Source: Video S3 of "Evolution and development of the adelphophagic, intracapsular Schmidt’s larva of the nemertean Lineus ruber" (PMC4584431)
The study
The authors describe development in the ribbon worm Lineus ruber, from egg to juvenile, using live observation, confocal microscopy of fixed samples and gene expression. Females lay jelly egg masses holding many pear-shaped capsules, each with several eggs. Development takes place inside the mass, and viable embryos often share a capsule with unfertilized eggs or embryos arrested during cleavage.

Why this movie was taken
It is part of the basic description of live development inside the capsule. The animals come from wild-collected adults and are untreated; egg masses were kept in seawater at 14 °C. It is a single view without fluorescent markers, probably through a stereomicroscope; pale yellowish bodies lie against a dark blue background. The text cites it when describing the early juvenile, about 20 days after laying, but the caption says only "developing embryos", so the exact stage is unsure. Magnification differs between the first and last frames, and the last is darkened. Frame interval, playback speed and scale are not given.

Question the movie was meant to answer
What do the developing animals look like and do inside the capsule, and how do they compare with the other contents around them?

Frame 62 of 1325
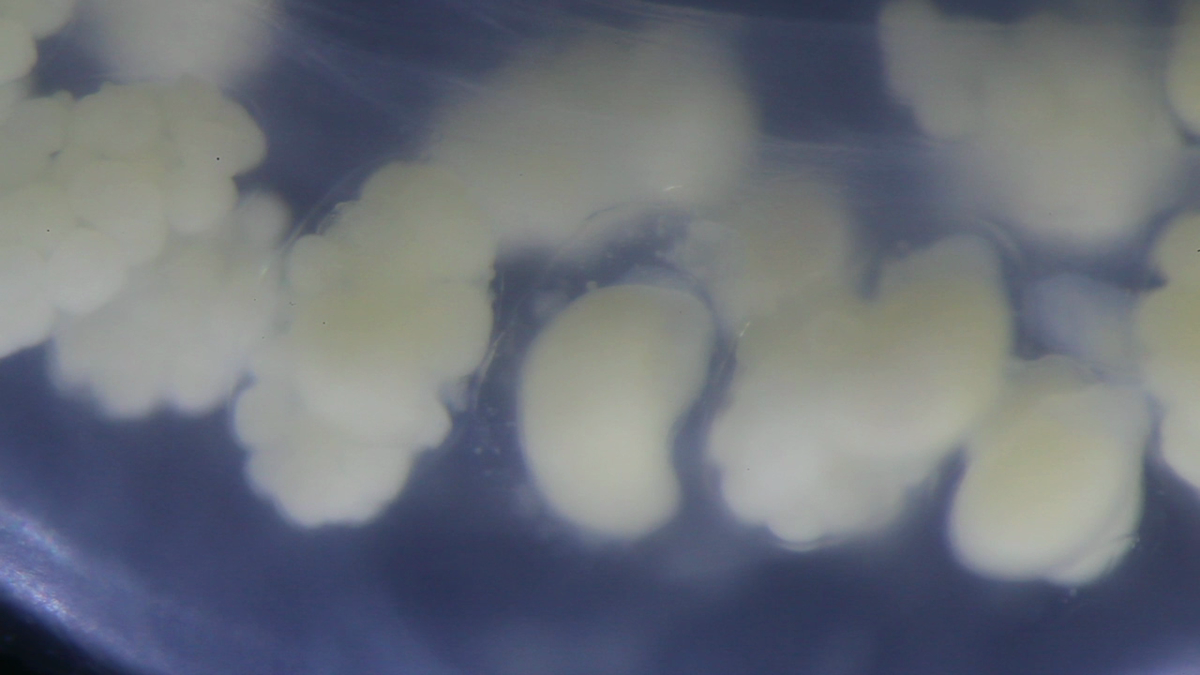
This is a *Lineus ruber* egg mass, a jelly in which pear-shaped capsules hold viable embryos beside siblings that were never fertilized or arrested during cleavage. Those siblings are food: other work on this species shows that the Schmidt's larva builds its juvenile body from separate rudiments inside a transient larval epidermis, develops a mouth and pharynx, and swallows the nurse eggs whose yolk then fuels growth. Ciliated epidermis and, later, body-wall muscle let the animal turn and bend without leaving the capsule. The movie asks which bodies behave as living animals and which are only provisions.

Two kinds of content already differ. Several bodies have a smooth, continuous surface and an elongated or bean-like, bent form, as expected of an integrated epithelium around an organized embryo. Their opaque, yellowish interior is probably yolk, partly in the gut, and the more translucent margin on some is probably body wall. Beside them lie knobbly clusters of rounded units, probably aggregated nurse eggs or arrested embryos, though one frame cannot separate whole eggs from large blastomeres. The smooth bodies are probably late larvae or early juveniles. Faint membranes and debris surround them; whether they move or feed cannot yet be judged.

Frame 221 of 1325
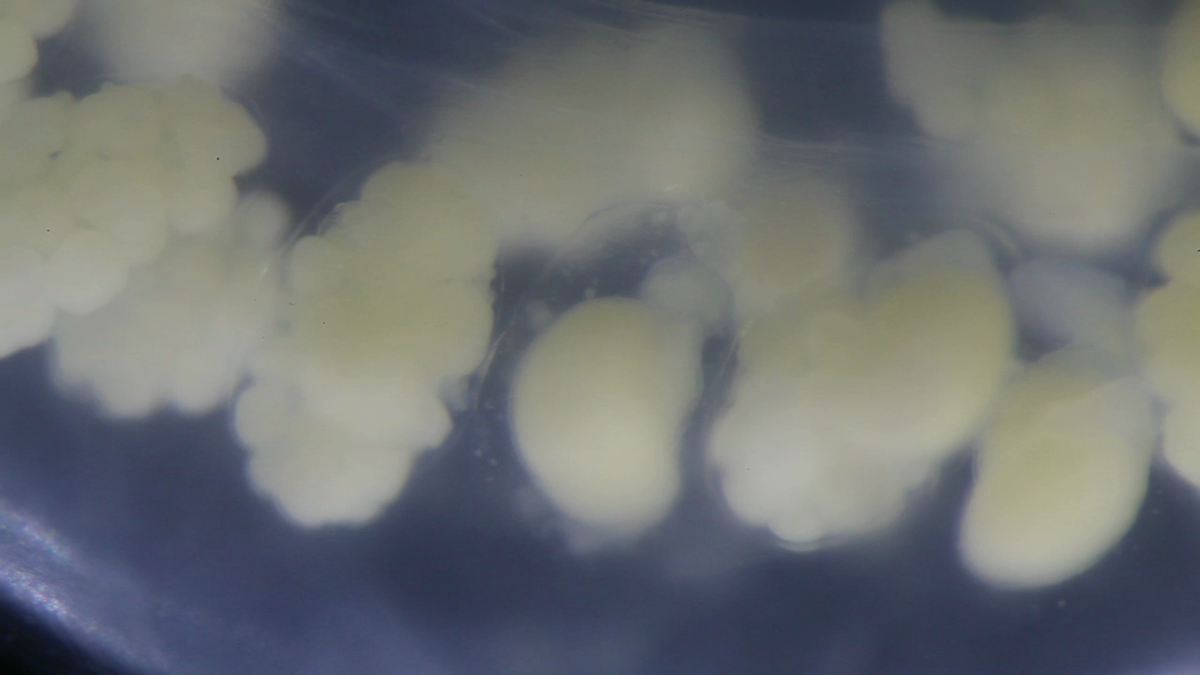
The smooth bodies are living animals, turning and perhaps bending in place, while the knobbly clusters stay put. Because the clusters keep their positions and outlines, drift of the whole mass cannot explain the movement.

The animal at the row's far end gradually loses the pleated, pale flap along its free edge and presents a smoother profile, consistent with rolling, unbending or both; the flap could be a fold of body wall or loose membrane. Its clear end crosses in front of a second yolky body, partly hidden behind it. The central animal turns too: its upper edge draws back and uncovers a clear, rounded body behind it, which slides a little way out toward the neighbouring animal. That body has a rim of its own, already separate from the trunk at the start, so it is probably a vesicle or failed embryo rather than the animal's head. The neighbour, lying against a cluster, shifts less, exposing more of a clear cap.

Ciliary beating could drive the slow rolling, and body-wall muscle any changes in shape, but neither is resolved here. I earlier read the translucent margin as body wall; in the row-end animal the clear tissue is concentrated at one end, which better suits a yolk-poor region, probably the head, ahead of a yolk-filled gut. No swallowing is visible.

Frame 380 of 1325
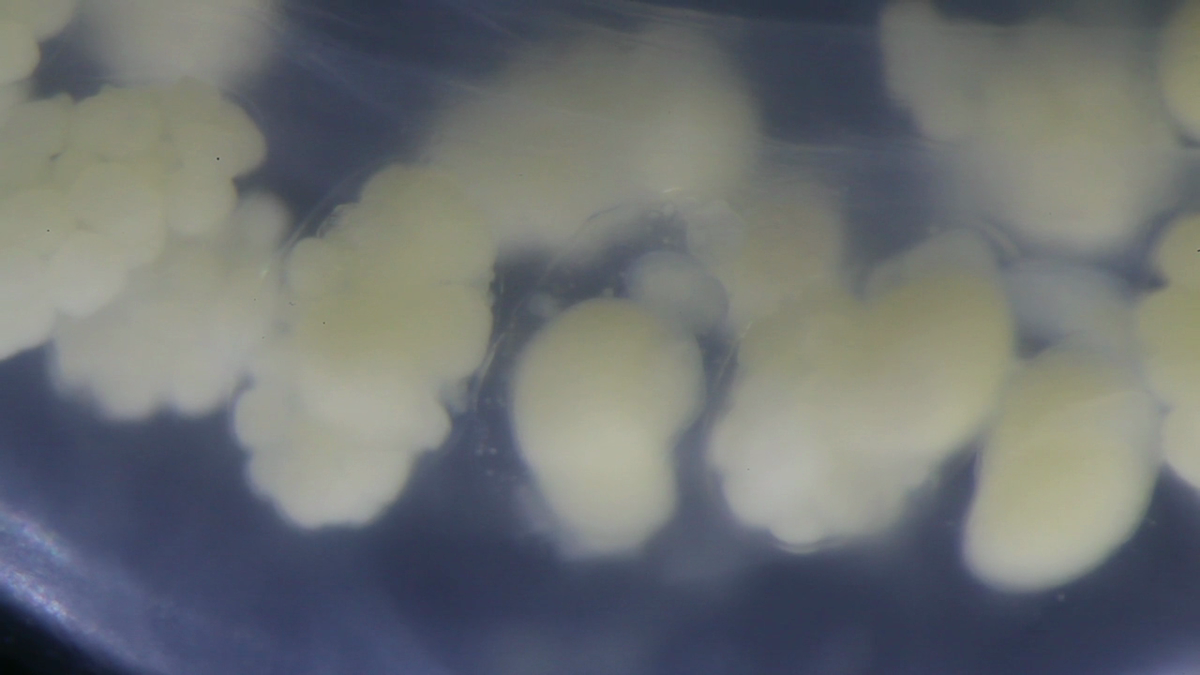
The central animal keeps rolling and bending within its own space. The concavity on the side facing the neighbouring cluster deepens gradually into a clear waist, while its clear margin there gives way to an opaque, rounded shoulder and the opposite flank also draws in near its lower end. A roll about the long axis would bring a yolk-filled flank and an existing bend into view; contraction of body-wall muscle could add to the waist, and a single view cannot separate the two. The slow, smooth change, without a twitch, probably favours ciliary rolling.

The clear round body beside this animal keeps its own outline and slips only about a tenth of its width while the trunk turns. That supports its being separate from the animal, perhaps a vesicle or a failed embryo.

The animal at the row's end reorients slightly, its pale upper end becoming less distinct. The knobbly clusters stay unchanged and apparently uneaten, consistent with passive provisions.

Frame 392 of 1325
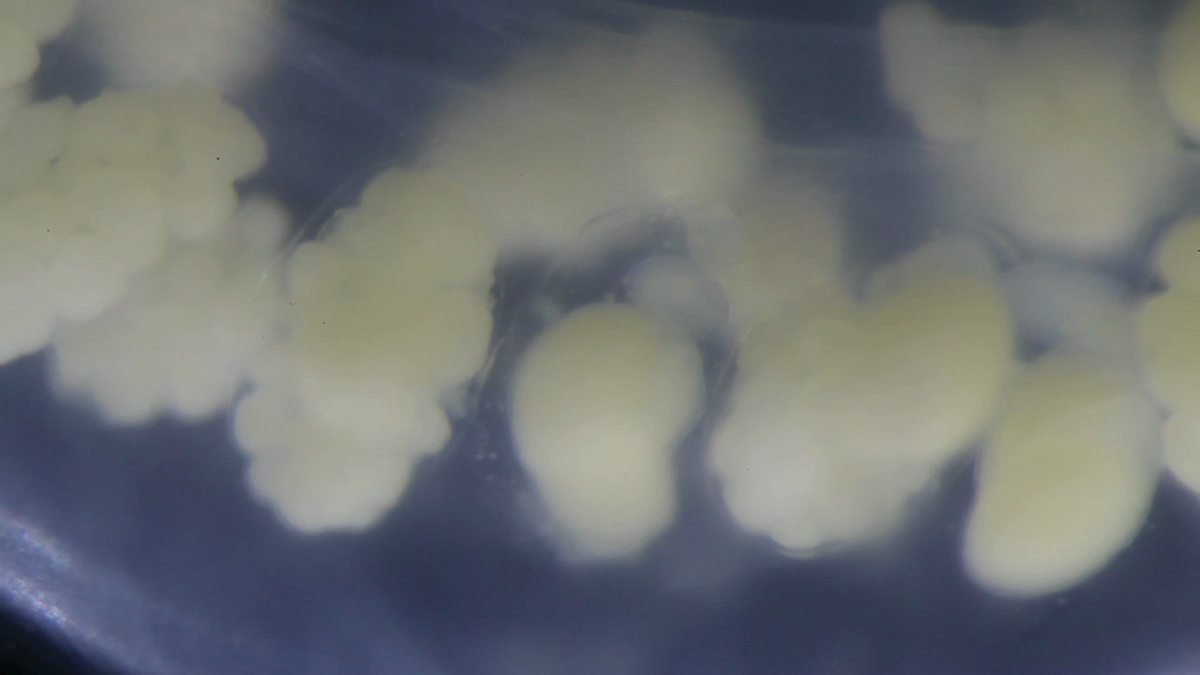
No animal visibly rolls, bends or feeds over this short interval. The central animal keeps its waist and opaque shoulder, and the animal at the row's end keeps its bean-shaped profile. Late in the interval the embryos, knobbly clusters and clear round body all shift slightly in the same direction without changing shape or spacing. This is a displacement of the whole preparation, so it should not be counted as swimming or muscle contraction.

The waist holds its shape, so the central animal shows no quick contraction and relaxation here. That fits the slow turning seen over longer stretches, but it doesn't settle whether cilia or sustained body-wall muscle tone drive it, because either could look still over so few frames. The clusters' unchanged lobes again give no sign that they are being eaten.

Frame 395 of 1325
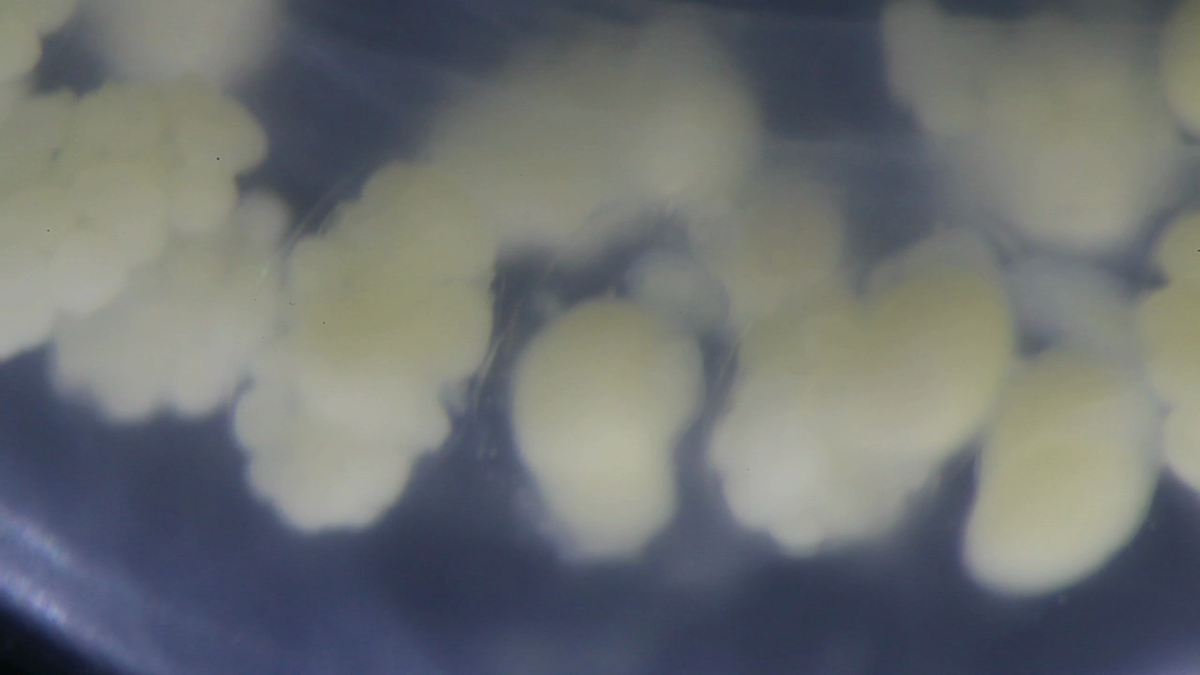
The animals hold their posture over these three frames, with no visible turning, bending or feeding. The central animal keeps its waist and rounded shoulder, and the animal at the row's end keeps its smooth bean shape. Embryos, nurse-egg clusters and the clear round body all move slightly together, back toward where they lay before the last displacement, and look a little softer. The whole preparation is rebounding from a brief nudge, probably with a small change of focus, so this tells us nothing about cilia or muscle.

The softer outlines of the clusters should not be read as nurse eggs fusing or breaking down, because their lobes keep the same number and arrangement and the animals' edges soften too. So brief a stillness is compatible with slow ciliary rolling or with sustained muscle tone, and it neither supports nor weakens the earlier distinction between living animals and passive provisions.

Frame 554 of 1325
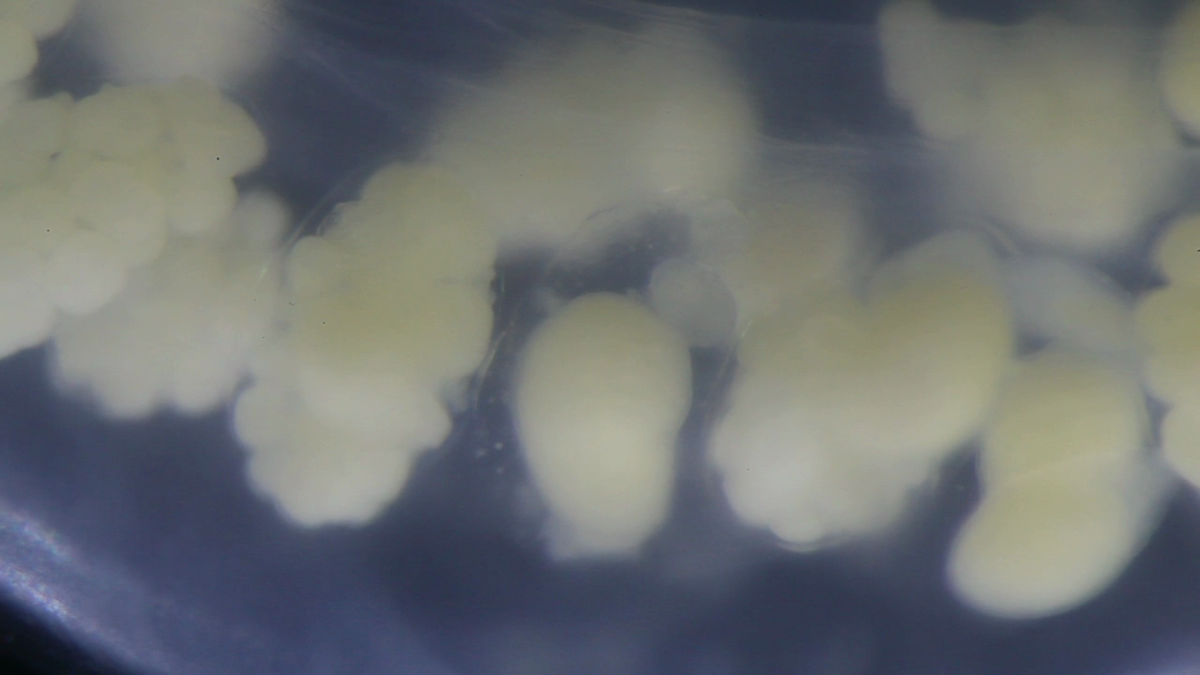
The animal at the row's end turns actively while the clusters hold position, so the movement is its own. Its clear end, lying across the front of the second yolky body, swings down along that body while its opaque end pushes outward, so the oval tilts and moves off the body behind. A notch opens on the flank facing the neighbouring cluster, giving a kidney-shaped silhouette, but it lies where the two outlines part, and the pale line across this waist is the front animal's own margin. No bending is therefore needed. Ciliary beating could turn a whole body in this way, although a contribution from body-wall muscle cannot be excluded.

The clear zone beside the opaque mass widens as this end comes into profile; it moves with the animal, so it is probably yolk-poor tissue, perhaps the head, rather than capsule membrane.

The central animal turns too: its shoulder recedes and its waist becomes shallower, so that waist was not a fixed constriction. The clear round body beside it keeps its own outline, supporting its separateness. No feeding is visible.

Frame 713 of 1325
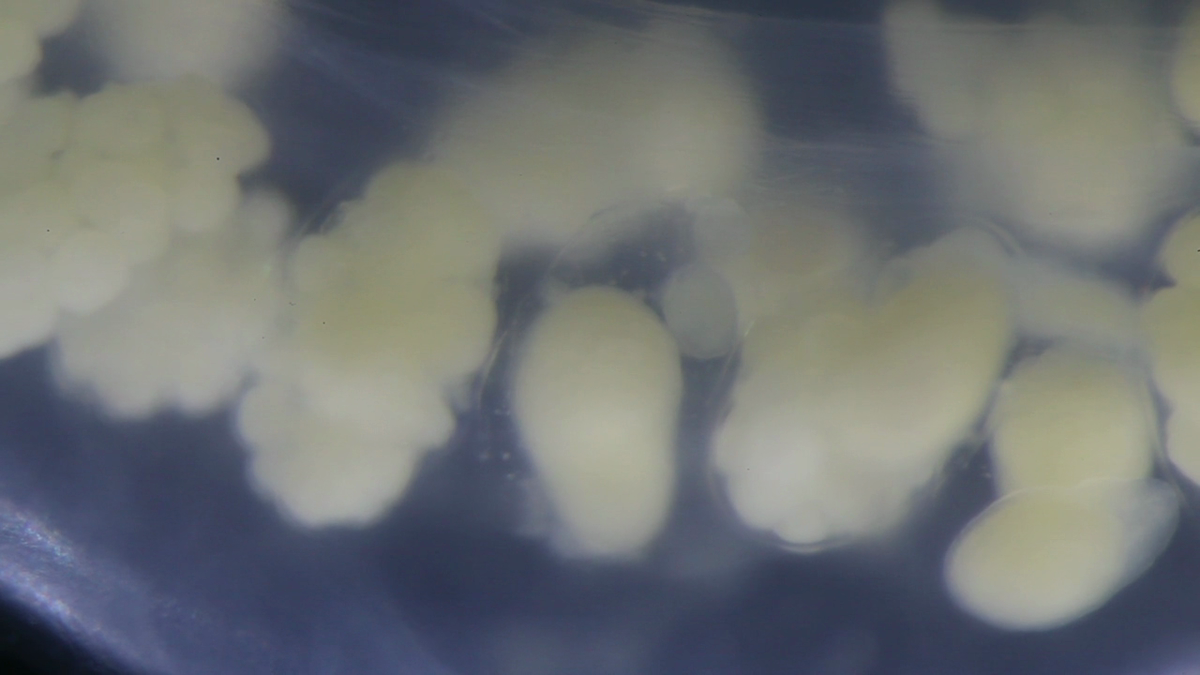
The animal at the row's end completes its turn until it stands out as a smooth oval with an opaque, yolk-rich trunk and a translucent end. Most of the turn comes early in the interval; then it slows. Its margin runs without a break across the front of the rounded mass above, whose own sides pass down behind it, and both ends of the oval are free. These are therefore probably two animals, one lying over the other; one animal folded sharply back on itself would need a join at one end, and none is seen. The mass above barely changes form, so this interval does not show whether it is alive.

The clear zone tapers with the lower animal, which supports yolk-poor tissue, perhaps the head, rather than loose capsule membrane. The oval keeps its general form as it swings, as expected of ciliary turning of a whole body; small muscular bends would be missed.

The central animal turns slightly, toward a plainer pear-like profile, and the clear round body settles a little deeper into the gap beside it. The knobbly clusters keep their lobes, and no feeding is visible.

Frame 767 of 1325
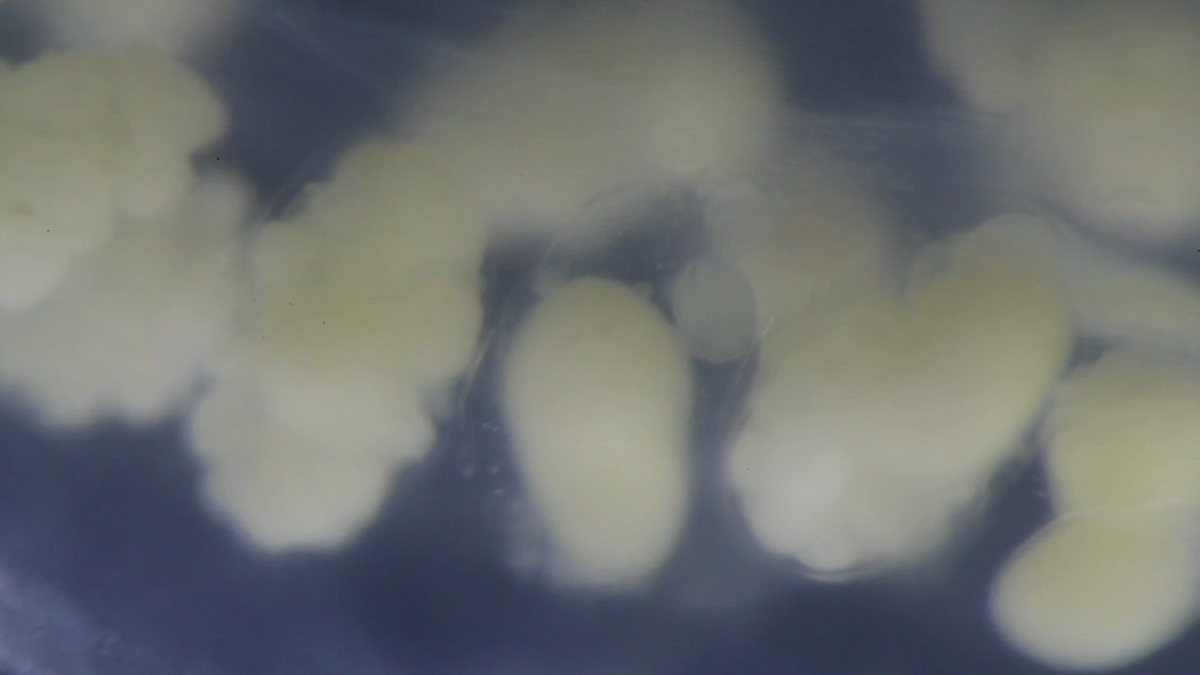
The animals largely hold their posture, and most of the apparent growth comes from increased magnification, which begins late in the interval: embryos, knobbly clusters and the clear round body all enlarge and spread apart together, so no swallowing or swelling need be invoked.

Before that, the lower animal at the row's end keeps its tilt and its overlap with the rounded body above, so the turn seen earlier has paused. Its smooth margin still crosses that body without a visible join, as expected of two overlapping animals. The translucent end then largely leaves the view, so its loss is not a roll or a retraction.

The central animal's waist looks slightly shallower, perhaps a little more slow rolling, though the change is small once enlargement is allowed for. Intermittent turning could reflect changing ciliary drive or contact with neighbours; neither can be seen. The clusters retain their lobes, still with no sign of being eaten.

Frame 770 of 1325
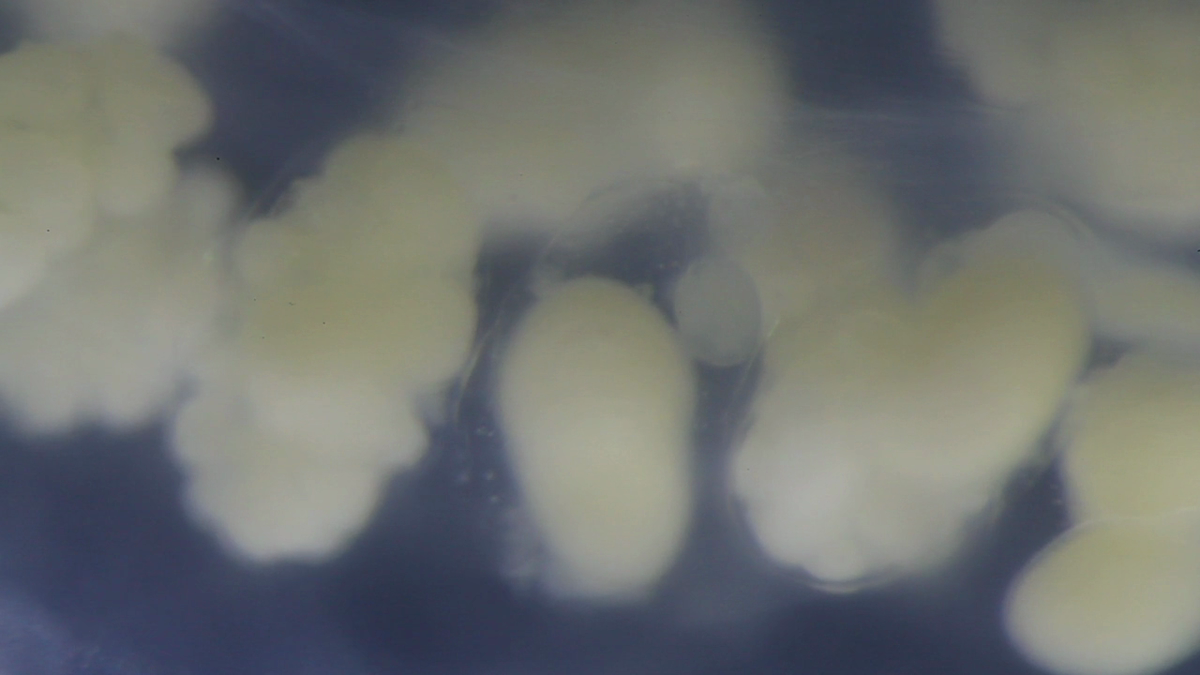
The animals show no resolvable turning, bending or feeding over these three frames. The central animal, its neighbour, the knobbly clusters and the clear round body all spread outward in proportion as magnification keeps rising, so none of this is growth or swimming. The central animal keeps its shallow waist, and the smooth neighbour stays bent against its lobed cluster. At the row's end, the lower animal still overlaps the body above along the same pale margin.

Such a short hold is expected if the bodies turn slowly by ciliary beating, but it is too brief to exclude muscular bending. A thin membrane still follows the lower edge of the neighbour's cluster, probably capsule wall or egg envelope. It would keep the animal close to its provisions, though contact alone is not evidence that it is swallowing them.

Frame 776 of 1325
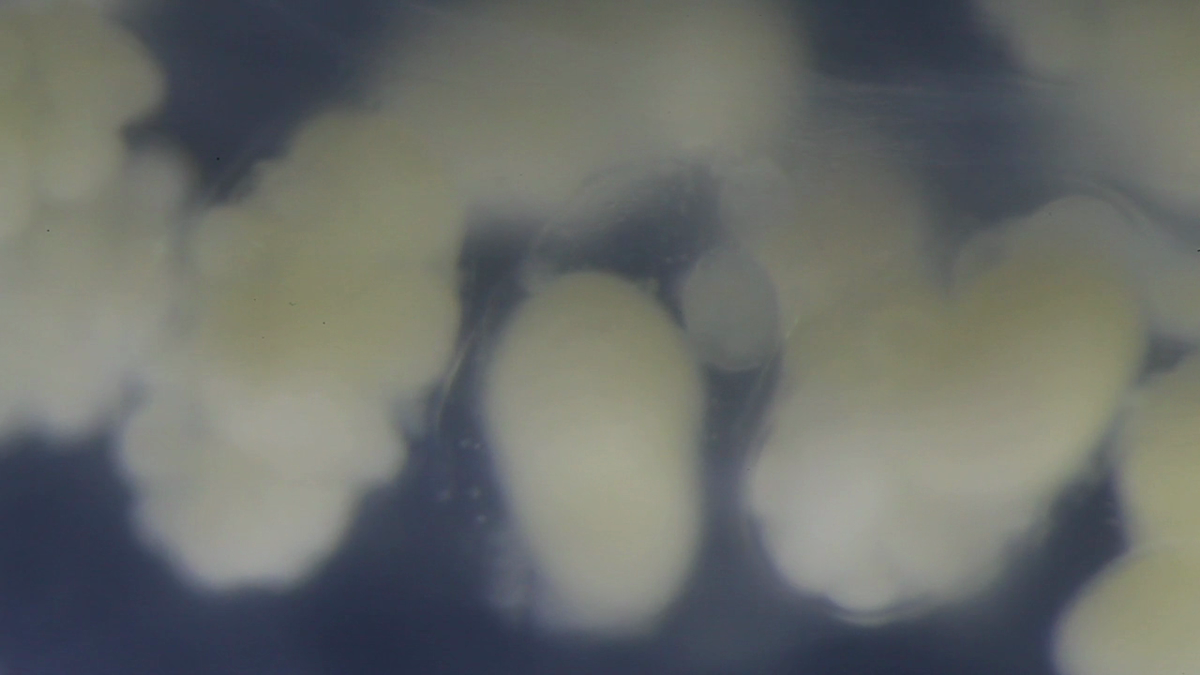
The animals again hold their posture: embryos, nurse-egg clusters and the clear round body all enlarge and spread apart in proportion as magnification keeps rising, so there is no sign of growth, swelling or swimming. The central animal keeps its shallow waist, and its bent neighbour still curves over the lobed cluster with the same cleft between them. The cluster keeps its lobes, so this close contact still shows no swallowing.

The small granules beside the central animal, possibly yolk or cell debris, keep their arrangement relative to its flank. A ciliated epidermis can stir the surrounding fluid, but no such flow is resolved here. The granules may be held in jelly or against a membrane, or the interval may simply be too short, so their stillness doesn't argue strongly against ciliary rolling. Slight softening of the outlines affects animals and clusters alike and is probably focus, not tissue breakdown.

